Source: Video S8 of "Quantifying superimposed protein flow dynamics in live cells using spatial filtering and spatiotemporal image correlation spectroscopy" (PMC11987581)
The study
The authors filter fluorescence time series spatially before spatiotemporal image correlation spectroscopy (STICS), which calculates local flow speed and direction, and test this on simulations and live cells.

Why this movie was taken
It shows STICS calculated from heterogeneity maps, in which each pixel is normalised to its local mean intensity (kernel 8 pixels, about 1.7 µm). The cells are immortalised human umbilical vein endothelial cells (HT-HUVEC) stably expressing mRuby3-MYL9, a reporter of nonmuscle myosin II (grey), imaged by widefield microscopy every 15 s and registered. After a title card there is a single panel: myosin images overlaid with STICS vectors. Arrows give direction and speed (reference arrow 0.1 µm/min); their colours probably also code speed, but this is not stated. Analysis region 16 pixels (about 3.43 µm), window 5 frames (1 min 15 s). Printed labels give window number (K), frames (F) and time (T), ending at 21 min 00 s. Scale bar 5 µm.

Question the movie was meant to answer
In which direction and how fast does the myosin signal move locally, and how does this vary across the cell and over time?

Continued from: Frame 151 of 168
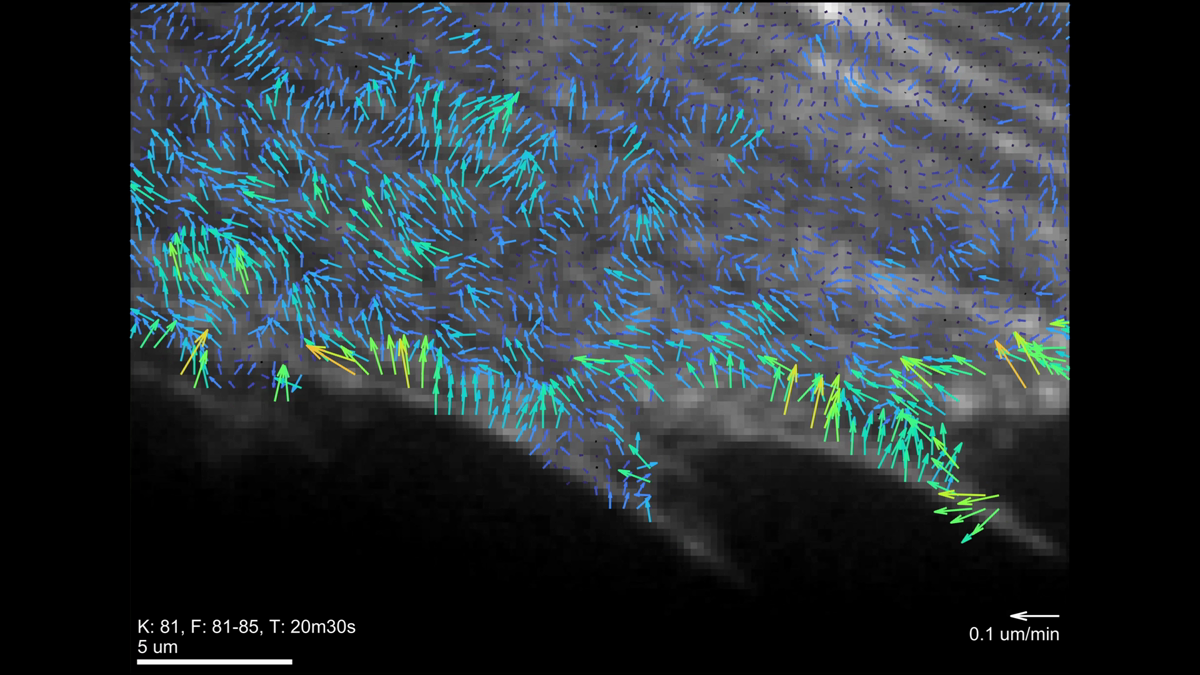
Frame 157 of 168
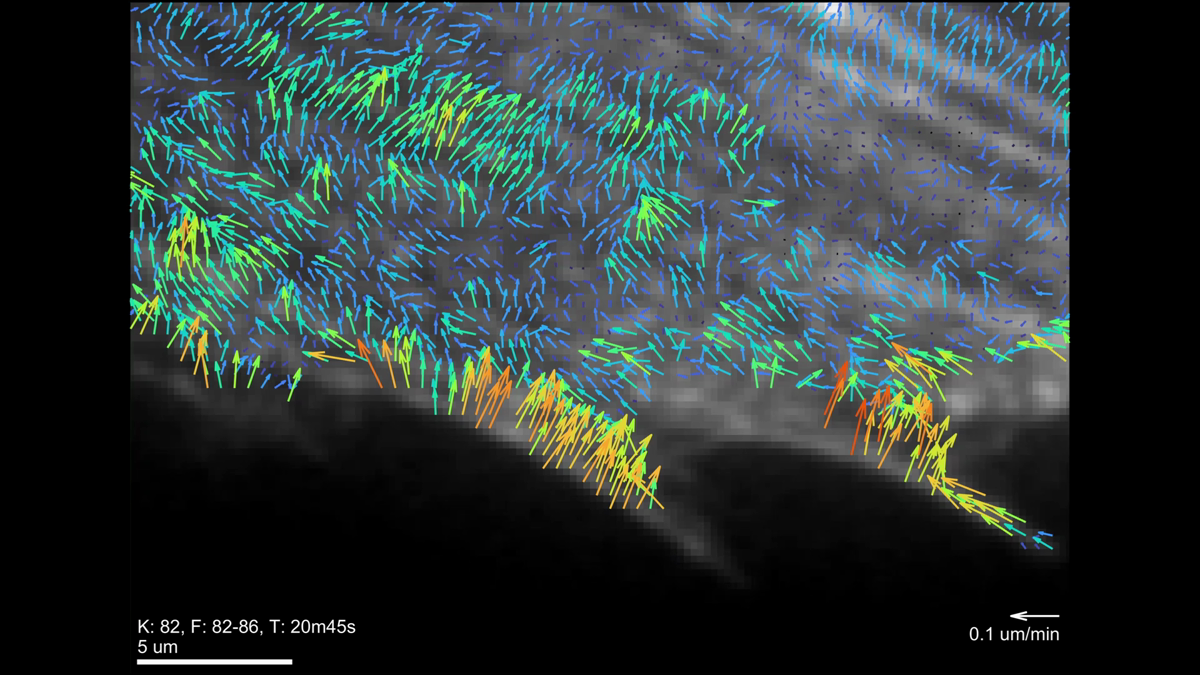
The myosin network surges inward by 20 min 45 s, most strongly along its margin. Edge myosin between the far margin and the projection rises to about 0.1-0.14 µm/min, and the concave arc again reaches similar speeds, while the cortex a few µm behind stays at a few hundredths. The arc's outline does not recede further in this interval, and the edge beside the projection has kept its place since the first window, so these vectors do not by themselves show new shortening. A movement of about 0.1 µm within one window would be hard to see, but a sustained one would have accumulated.

The deep band accelerates to about 0.09 µm/min, and the far end of the oblique-bundle domain resumes drifting at roughly 0.05. Both tilt toward the bundles, as does much of the margin, so residual registration error may contribute. Persistent sideways drift behind the arc shows that not every region shares the change.

Myosin beside the projection goes from nearly still to fast after one image is exchanged, without the outline following, so the swing is probably noise near background rather than failed pinning. The faint protrusion at the far margin continues to withdraw, to about 1.5 µm beyond the first outline.

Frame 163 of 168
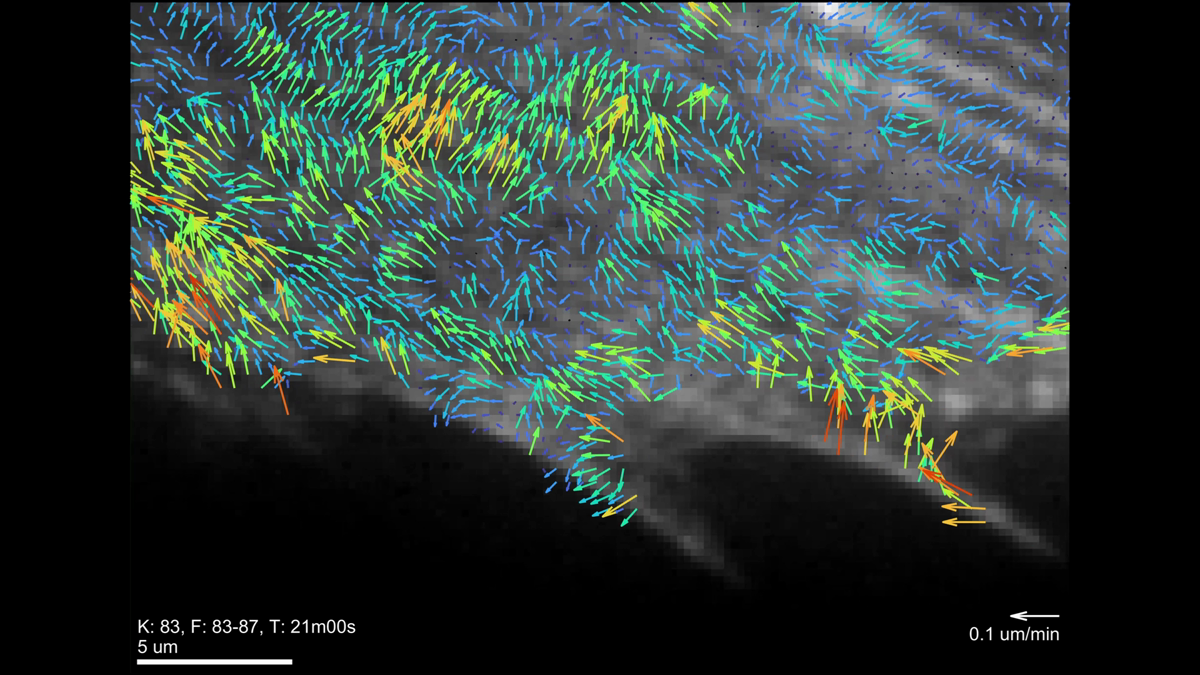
The myosin network drives its inward drift deeper by 21 min 00 s, while the margin between the far margin and the projection loses it. The deep band speeds up to about 0.1-0.12 µm/min, and the patch behind the far margin widens at similar or higher speed, yet edge myosin beside the projection drops from 0.1-0.14 µm/min to a few hundredths, sideways or slightly outward. The last surge there was therefore brief or edge noise. The concave arc keeps only scattered fast vectors. Much of the cortex also gains sideways motion away from the oblique bundles, and the bundle domain turns that way too, so residual registration error probably contributes. It cannot explain opposite changes at edge and depth.

The faint protrusion at the far margin draws back further while the cortex just behind it moves inward, consistent with actomyosin pulling that region in.

Across four minutes, the myosin pattern has moved inward by roughly half a µm, most of it in the first two minutes. The concave arc has receded by 0.3-0.8 µm along most of its length and the inner flank of the projection by about 2 µm, while the projection's outer edge has stayed still. Tension is thus reshaping the margin between fixed points, while the rise and fall of the flow speeds is largely shared by the whole field and may owe much to registration.

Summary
Nonmuscle myosin II, seen through its tagged light chain, forms the bundles and cortical network that keep this endothelial cell under tension. Known mechanism: bipolar myosin filaments pull on actin that is crosslinked and anchored at adhesions, so the network creeps rather than flows freely. The movie covers only 17 min 00 s to 21 min 00 s. Throughout, the deep network drifted mainly inward from the free edge. The domain crossing the oblique bundles peaked at 18 min 00 s (mostly around 0.1, locally near 0.16 µm/min), slowed to near standstill by 19 min 30 s, partly recovered by 20 min 00 s and was mostly slow at 21 min 00 s, when another deep band and the cortex behind the far margin moved at 0.1 µm/min or more. Meanwhile the margin changed shape. The concave arc receded by 0.3–0.8 µm along most of its length and the projection's inner flank by about 2 µm, while the projection's outer edge stayed still. A faint, myosin-poor protrusion grew about 2 µm beyond the far margin by 19 min 30 s, then partly withdrew. Contraction against fixed anchors probably explains the receding edge, but neither force nor adhesion was measured.

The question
The movie answers this partly. Myosin moves mostly inward, at a few hundredths of a µm/min in much of the interior and about 0.1–0.16 µm/min in faster domains. Inward direction in the deep network is the firmest result: it recurs in non-overlapping windows (frames 85, 113, 138 and 163), although the bundle domain turns sideways in the last, and the pattern moves relative to a margin that stays in place. Absolute speed is uncertain, because the pattern itself shifts about 0.4 µm in the first two minutes and 0.15 µm in the next two, more than most interior vectors imply. Timing is also uncertain: the sideways turns (18 min 30 s, 19 min 15 s, 20 min 30 s), the standstill and the 20 min 00 s surge follow shifts shared by the whole field, so residual registration error probably contributes heavily. Differences between regions in the same window are safer. Edge vectors often disagree with what the outline does, and no error estimates are shown.

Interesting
1. The cell extends and retracts neighbouring parts of its margin at once. A faint protrusion appears at the far margin by about 18 min 00 s and begins to withdraw by 20 min 30 s as brighter myosin strands lie within it, while the arc on the other side of the projection recedes. I am confident of the shape changes. A lamellipodium later pulled in by myosin II is a guess; in other endothelial monolayers, local lamellipodia are frequent (PMC4320108). An actin marker and Arp2/3 or ROCK inhibition could test it.

2. The bay beside the projection deepens while the projection's outer edge stays fixed, suggesting a pinned outer strand and a contracting arc. I am confident of the movement and moderately sure of pinning. Labelled paxillin with laser cuts of the arc would test it.

3. Flow crosses the oblique bundles at 17 min 45 s and 18 min 45 s, suggesting that stress fibres shift sideways as a group. I am moderately sure, because correlation detects movement along a bundle poorly and a shared image shift adds to it. Fixed beads for registration and photobleached stripes would separate these.

